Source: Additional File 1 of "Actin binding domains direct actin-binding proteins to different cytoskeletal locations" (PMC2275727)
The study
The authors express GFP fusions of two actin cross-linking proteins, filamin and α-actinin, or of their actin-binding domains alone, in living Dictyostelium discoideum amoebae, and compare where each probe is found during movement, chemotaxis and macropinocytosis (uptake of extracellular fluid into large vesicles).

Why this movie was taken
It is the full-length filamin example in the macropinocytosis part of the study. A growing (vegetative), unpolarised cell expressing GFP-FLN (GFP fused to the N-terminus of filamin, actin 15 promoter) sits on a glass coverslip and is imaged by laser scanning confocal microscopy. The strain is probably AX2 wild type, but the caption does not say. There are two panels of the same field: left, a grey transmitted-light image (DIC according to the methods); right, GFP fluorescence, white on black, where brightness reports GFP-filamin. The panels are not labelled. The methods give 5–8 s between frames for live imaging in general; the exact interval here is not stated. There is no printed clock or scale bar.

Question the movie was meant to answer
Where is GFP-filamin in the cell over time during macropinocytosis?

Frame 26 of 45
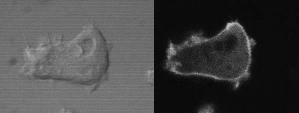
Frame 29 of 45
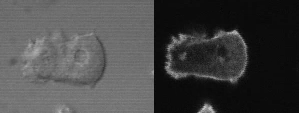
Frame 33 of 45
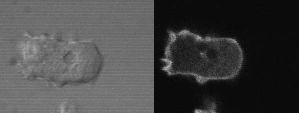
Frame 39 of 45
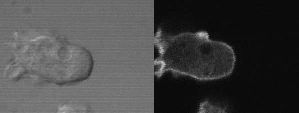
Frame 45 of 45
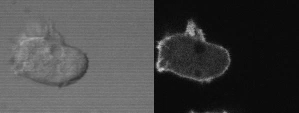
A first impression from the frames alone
One filamin-lined cup appears to make two vesicles in series: an inner pinch, then reuse of the remaining walls. Seen: a two-pronged cup lengthens (34-36), its filamin-rich walls meet part-way down in an X or hourglass shape with a small coated lumen below (36-37), and a thin ring lies inside the cortex at 38. The outer prongs widen instead of collapsing and become a larger coated ring by 41-43. Established: Dictyostelium cups can close near the base and leave PIP3-positive membrane at the surface. Inference: filamin stays on the remaining walls and gathers where they meet, so cross-linked actin may help constrict mid-cup, and the scaffold could be reused without building a new cup. The fluorescence panel crops the outer side, so two adjacent cups remain possible.

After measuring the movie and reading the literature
One drinking cup may fill two vesicles
In one event in one amoeba, a filamin-coated cup appears to pinch off a small inner compartment and then close its remaining walls around a second, larger one, which matches a two-step way of swallowing fluid already described in this species.

Sealing of two vesicles, which the claim needs, could not be tested: there is one focal plane and no fluid dye. The nearest substitute, a lumen darker than cytosol, failed for both compartments, although it succeeds for the first cup in this movie. What follows is one event in one cell.

Growing Dictyostelium drink by raising actin-supported cups that seal into vesicles. Near the end of this GFP-filamin movie a two-pronged cup (frames 34-36) narrows part-way down. At frame 37 its walls touch, leaving a lumen ringed by filamin in plane. At 38 a thinner ring lies inside the cortex; by 39 it has nearly gone. The outer walls stay bright, their junction becomes the next base, and a larger ring is seen at 40-43. The fluorescence panel crops the outer side, but DIC extends about 9 pixels further and shows the outer walls curling over by 39-41. Repeated frames, saturation and drift do not explain this.

The pattern is not the rule. Of the rings I could follow by eye, 1 of 3 here and 2 of 6 in Additional File 2 were followed by another closing cup at the same spot; two more were unfinished. One of those two had a nearly flat stage between, and neither showed an hourglass.

The mechanical idea is not supported. The waist lies at the bright end of the cup wall, but wall just as bright occurs away from it, and two touching walls add up by blur. Beforehand the brightest place is the base. The lower wall also lengthens as the waist forms, so the second compartment is not built only from old wall. The fast loss of the inner ring, with no dark vacuole left, fits a vesicle leaving focus, a fold being withdrawn, or filamin being shed; these data cannot separate them.

The source paper does not describe or plot the event in the passages and figures examined. The behaviour itself is known. Light-sheet work in this species showed cups pinching off a vesicle near the base, keeping signalling membrane at the surface, making more vesicles and generally finishing with lip closure (review). It argues against local actin pinching. Cup splitting is also common and is the main rival.

I conclude, at about 60%, that this is basal closure followed by lip closure, seen with a filamin label. Only the label is new.

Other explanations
1. Two neighbouring cups or lobes, or one cup that split, overlapping in this plane: about 23%. For: 62% of new cups arise by splitting (PMC5154761), lobed cups release several vesicles almost together (PMC7614961), and the lower wall grows anew at 36-37. Against: prongs look continuous and the two lumens share a wall.
2. One folded cup whose inner lumen stays open outside the plane and is then flattened or withdrawn: about 14%. For: the inner ring is lost in about 16 s against the 71 s mean for GFP-filamin, lumen not dark, no vacuole left. Against: ringed at 37, then displaced inward at 38. Fast loss also fits a sealed vesicle leaving focus, which the authors excluded from their counts.
3. Noise, drift, duplicated frames or saturation: about 3%.

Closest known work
PMC7614961 (opened), nearest: Dictyostelium light-sheet imaging. In basal closure the cup deepens, narrows, constricts locally and pinches off a vesicle near the base; PIP3 stays at the surface and can yield further macropinosomes, generally ending in lip closure. A basal then a lip closure is shown there in Figure 3D (text read; figure not viewed). Same: species, order, geometry. Differs: PIP3, F-actin and Scar/WAVE reporters, not filamin; it concludes that local pinching by actin is not the cause.
PMC7616836 (opened): review saying the same.
PMC5154761 (opened): cups often split; supports rival 1.
PMC7416115 (opened): RGBARG mutants bud small vesicles from the ruffle base while the PIP3 patch persists.
PMC8355319 and PMC2978108: listings only, not opened.
Left as new: only the filamin label on such an event, n = 1.

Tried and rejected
Filamin enrichment specific to the waist: not demonstrated. Dark-lumen proof of sealing: failed for both compartments, though the same measure works on the first cup. Tracking the inner vesicle after 39 in fluorescence and DIC: nothing clear. Other cups as comparison: the first cup's outer extension collapses to a cap at 20-24, and the left-end ring of 17-20 leaves a bright foot that forms no second clear ring. The lower-right pair in Additional File 2 as a strict repeat: rejected, because the surface is nearly flat between the two cups. Chemotaxis movies as negative controls: rejected, few cups.

